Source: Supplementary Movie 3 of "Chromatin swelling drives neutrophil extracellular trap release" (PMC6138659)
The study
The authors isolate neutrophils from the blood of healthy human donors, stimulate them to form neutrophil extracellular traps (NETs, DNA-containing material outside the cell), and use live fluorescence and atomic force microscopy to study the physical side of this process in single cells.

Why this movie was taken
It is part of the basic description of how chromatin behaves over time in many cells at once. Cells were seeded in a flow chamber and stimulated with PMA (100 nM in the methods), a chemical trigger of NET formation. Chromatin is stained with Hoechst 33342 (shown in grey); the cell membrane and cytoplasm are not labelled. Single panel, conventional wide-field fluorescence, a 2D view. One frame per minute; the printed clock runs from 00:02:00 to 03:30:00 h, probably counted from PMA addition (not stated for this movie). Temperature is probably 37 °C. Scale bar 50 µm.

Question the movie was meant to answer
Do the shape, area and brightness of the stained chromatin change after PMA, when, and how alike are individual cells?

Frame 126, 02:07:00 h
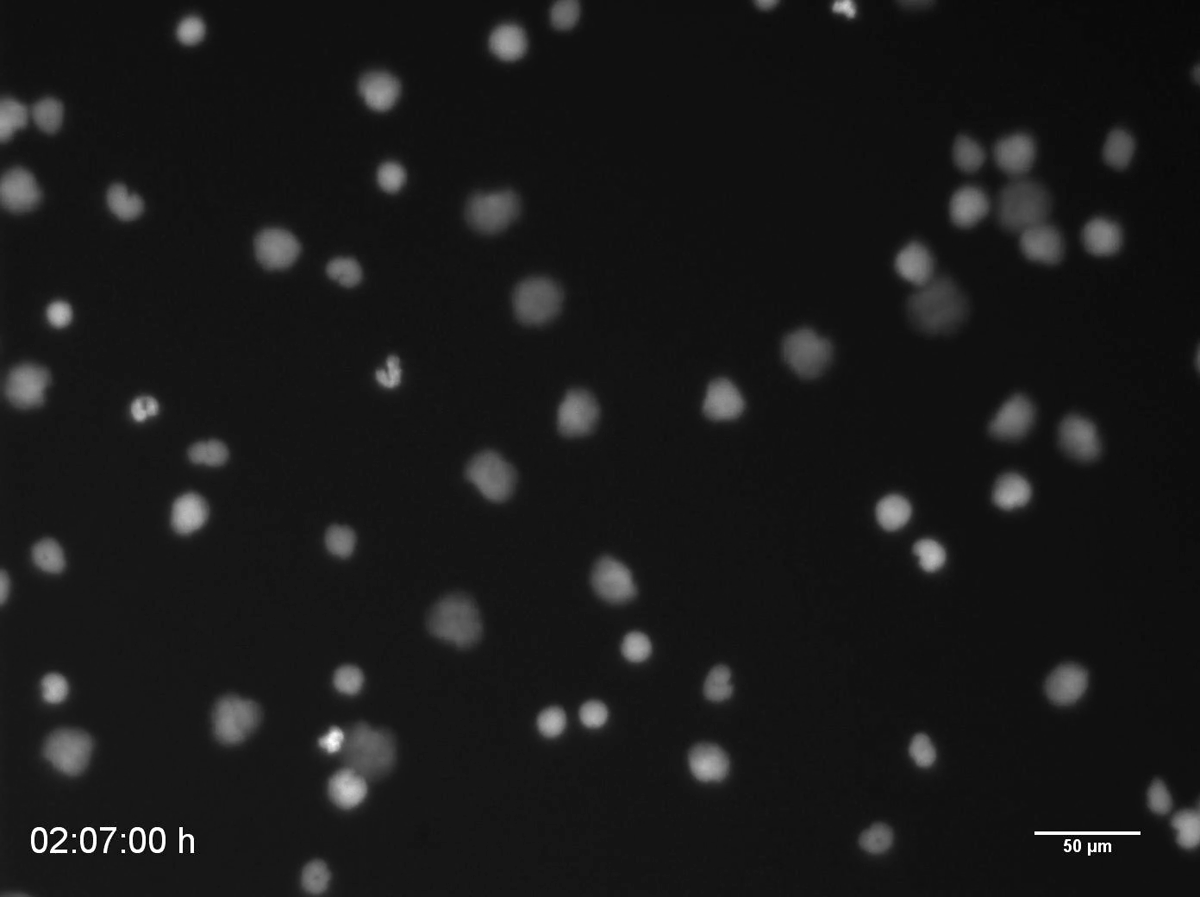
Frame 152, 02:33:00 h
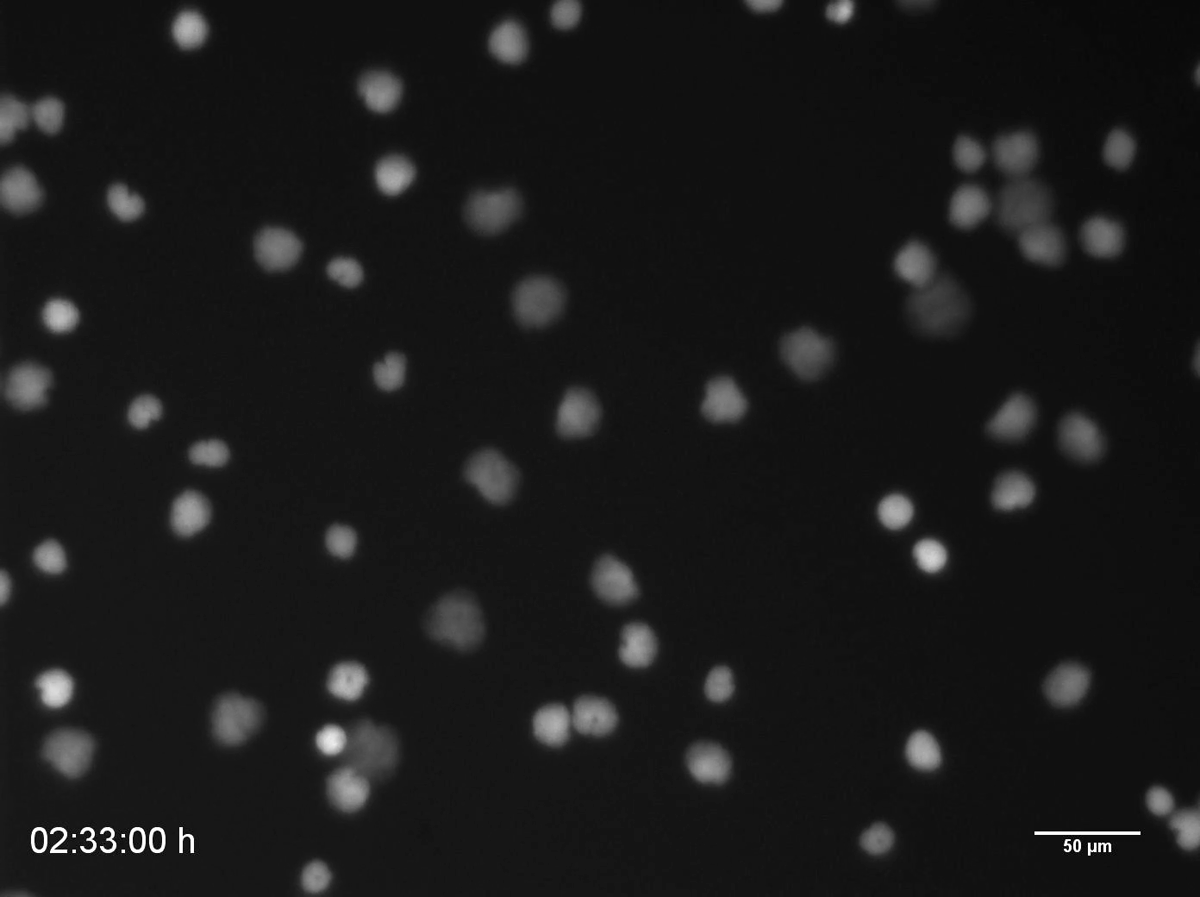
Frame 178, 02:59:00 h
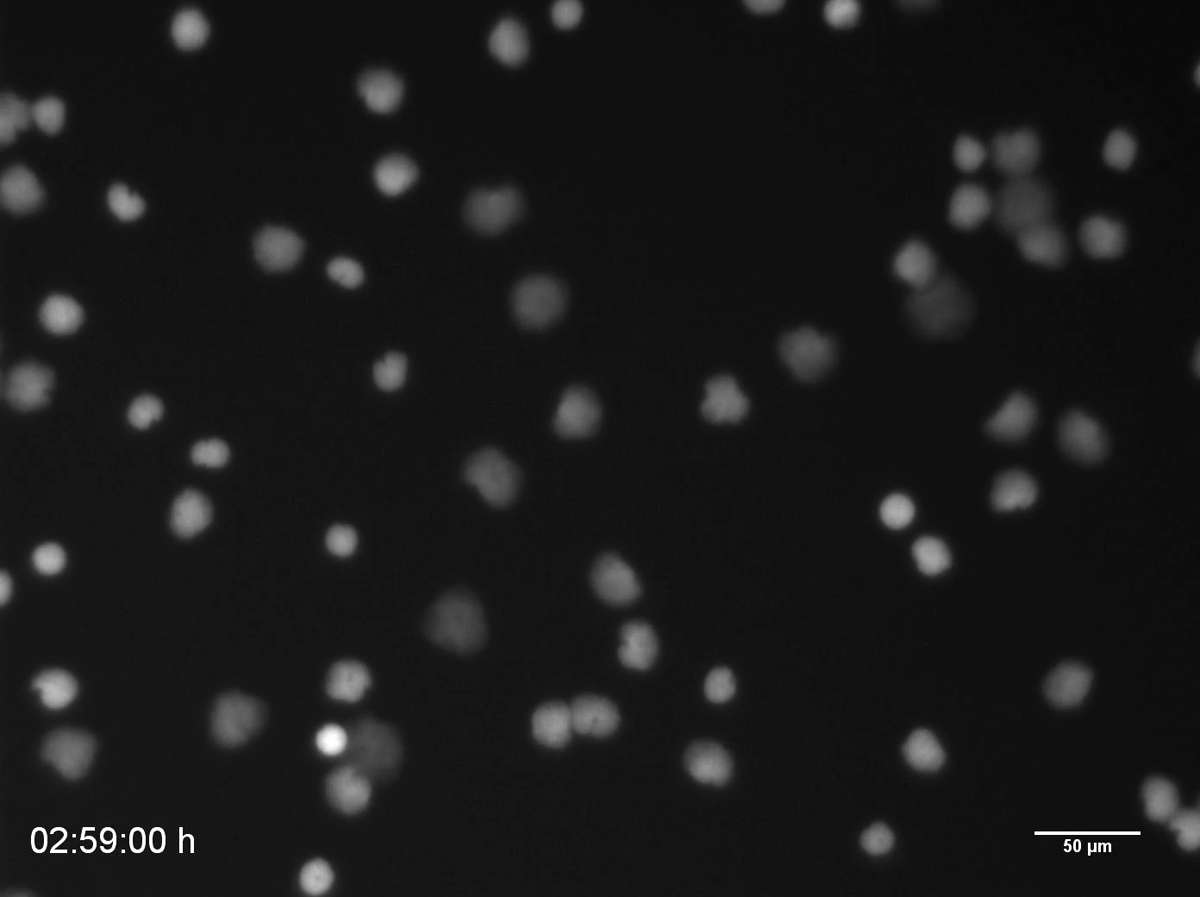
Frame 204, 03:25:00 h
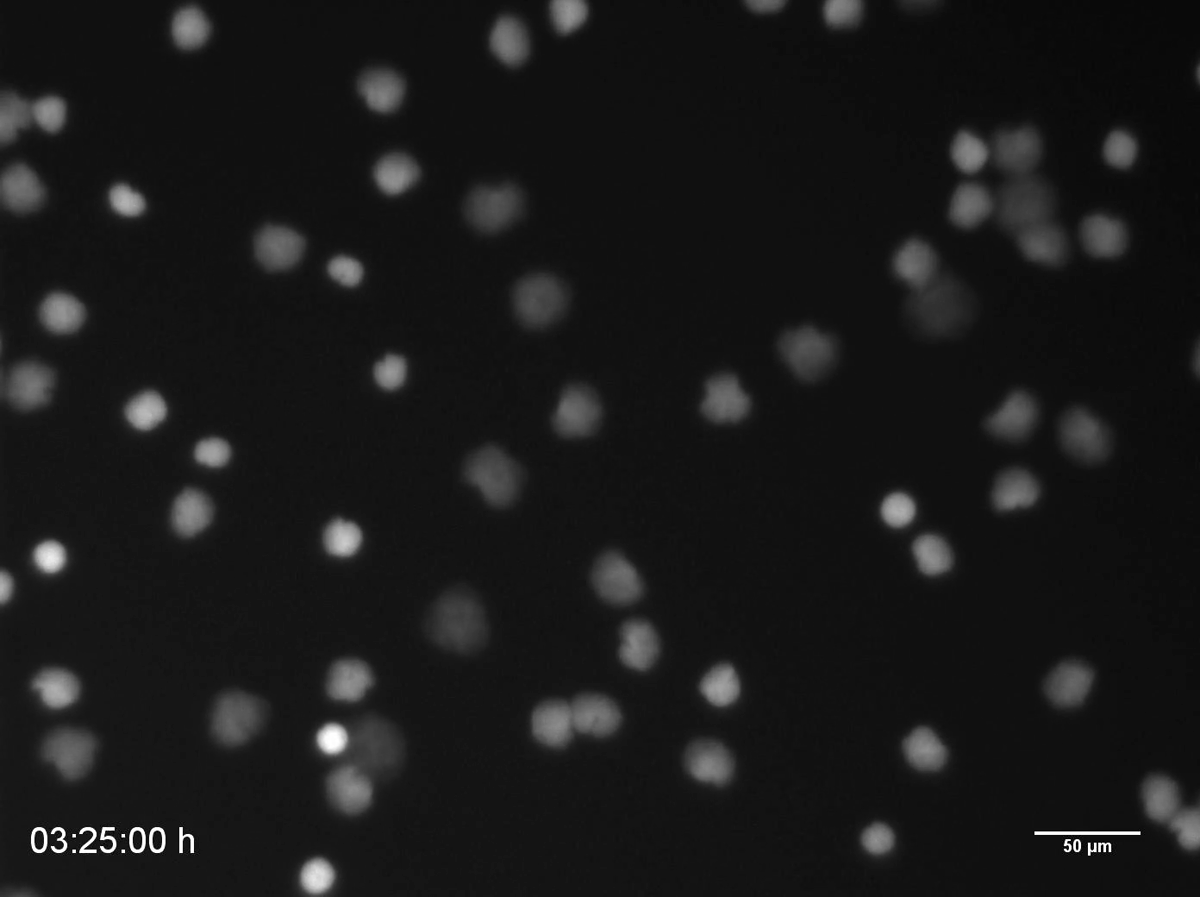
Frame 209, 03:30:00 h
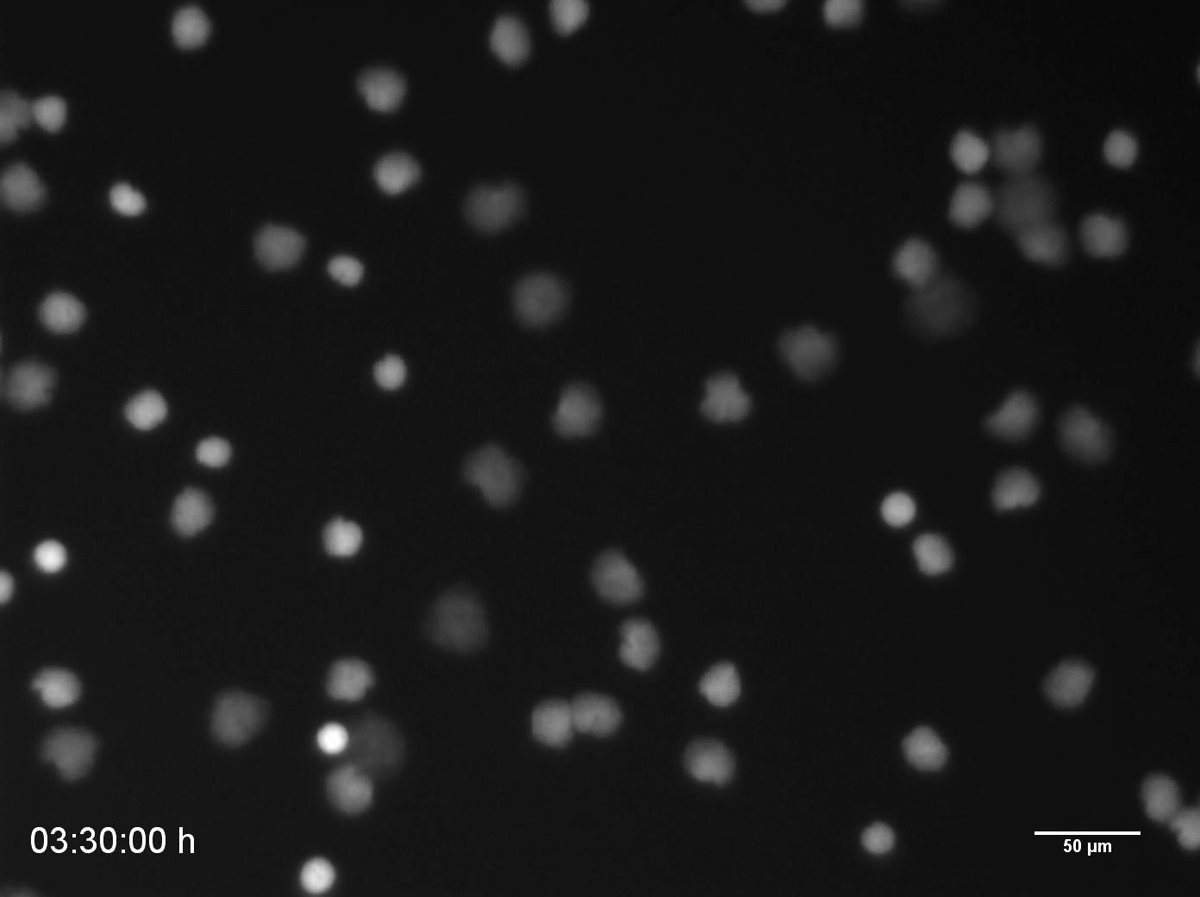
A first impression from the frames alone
One nucleus goes straight from bright lobes to a compact bright disc, with no dim swollen stage, and never opens. Seen: most nuclei swell and dim as their lobes fuse, and only later draw in to a brighter disc. This nucleus keeps very bright lobes past 2:07, fuses them between about 2:11 and 2:21, and is at once a small, smooth, bright disc. It then brightens further without growing and is among the brightest bodies at 3:30. Inference: it may follow another route. One possibility is pyknosis or an apoptosis-like collapse. Another is decondensation inside a cell that had already rounded, so the chromatin had no flat space to spread into. Counting it as a delayed NET would then be wrong. It is one cell, and contact with neighbouring released chromatin could be relevant or coincidental.

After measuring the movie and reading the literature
Late bright nucleus swells like a known minority
The bright nucleus that seemed to skip the swollen stage does swell to about 2.6 times its area and dims briefly, so it looks like a very late example of a minority the authors already describe, although the movie ends before anyone can see whether it opens.

After PMA, most neutrophil nuclei in this movie lose their lobes, spread into a broad dim body, draw in to a brighter disc and burst open. The first reader picked one nucleus that appeared to skip the dim swollen stage, become a compact bright disc and never open.

What cannot be tested comes first. There is no membrane label, death reporter or later recording for this cell, so its shape and fate stay unknown.

The nucleus is real and striking: the last of the tracked nuclei to swell (frame 129) and the brightest at the end. The stronger claims fail. Its area doubles as the lobes fuse and ends 2.6 times larger, continuing to grow while it brightens. It also dims, though little: to 0.83-0.84 by brightness, against a median of 0.525 by the mean measure over 52 tracks. Because it was clipped at white beforehand, I also measured total signal per area, which falls to 0.63. That matches four unusual neighbours in the field (0.55-0.67) but not four typical late cells (0.36-0.46). So the reader's refuting test is met in part: a brief, shallow, enlarged stage.

Total Hoechst signal rises about 2.6-fold without collapse. A growing nucleus with rising signal argues against pyknosis but does not exclude another death.

Three of 51 other tracks (15, 22, 48) clearly expand without drawing in, with shallow dips, and all three open. The authors report this as population 2, under 10% of cells. A fourth, nucleus 33, draws in briefly, becomes a near-white disc, stays closed for tens of minutes, then opens. The fit is imperfect: nuclei 15 and 22 open within about 25 minutes of onset, whereas the target is still closed after 80.

A rounded cell is possible. On the non-adhesive surface in Movie 17, four of four followed nuclei make smaller discs without drawing in, against none of three adherent ones. But three of those four dim clearly and none brightens before opening, so roundness alone does not explain the brightness.

'Never opens' cannot be judged: at least eight other nuclei are also closed at the end, and the paper plots rupture delays of similar length.

Conclusion: probably a very late cell of a known minority type, exaggerated by clipping. Seen: swelling, shallow dip, rising signal, three clear area matches. Inferred: rounded shape and eventual opening. Only the brightness course of one cell is left as new, which is of low interest.

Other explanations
1. Pyknosis or apoptosis-like collapse, about 8%. For: small, smooth, bright, unopened. Against: area grows 2.6x, signal per area first falls to 0.63, total signal rises steadily, no fragments seen. The decisive caspase or annexin test cannot be run here.
2. Population-1 cell caught before drawing-in, about 12%. For: the record is censored; other unopened cells have drawn in only slightly (fall ratios mostly 0.85-0.97). Against: its area has levelled off for about 30 min with no fall.
3. Display clipping exaggerates it: a contributor, about 70%. For: white in frames 61-127 and from 169 on; the less clip-sensitive ratio is 0.63, not 0.84. Against: the unclipped minimum of 204 is still far above other dim stages.
4. Neighbour glow or contact, about 5%. Right-hand ring 53-62 grey levels against a disc over 200, and the neighbour fades while the disc brightens. Nucleus 50, beside the same released body, opens.
5. Focus or drift, about 2%: neighbours show nothing parallel.

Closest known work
Nearest: PMC6138659 (opened, source), population 2 in Supplementary Fig. 3. Same: area rises steadily without drawing-in. Differs: target starts very late, clips at white and is not seen to rupture. Left as new: only the brightness course of one cell.
PMC6781793 (opened, passages): same group; PMA NETosis does not need adhesion or spreading; fixed-cell counts, no brightness course.
PMC10418979 (opened, passages): spreading, nuclear swelling and release in fixed samples; no skipped dim stage in the passages seen.
PMC5423591 and PMC10486724: search hits only, not opened.

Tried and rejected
First crop was on the wrong nuclei, corrected in a check. A fixed threshold merged the target with the neighbour's glow in most frames from 73 to 126; replaced by half-maximum area with watershed. Onsets for 25, 15 and 26 were mistimed; a check used a second rule, which still misplaced release for 25 and did not find release for nucleus 1, and nucleus 3 was disturbed by a neighbour, so none of these three is counted as population 2. Nucleus 33 was removed from the clean matches after a check. A rank test of 15, 22, 33, 48 against the rest (p about 6e-5) is not used as evidence: those four were chosen after seeing the data. The onset-brightness correlation in a check (0.72 for dip against starting level, only 0.40 for dip against the level just before) includes mistimed onsets and is treated as a hint. PLL-g-PEG dips in a check were taken after release or on drifting cells and replaced by; p2 and p3 in a check are the same cell. Scale-bar detection failed, so areas are in pixels.

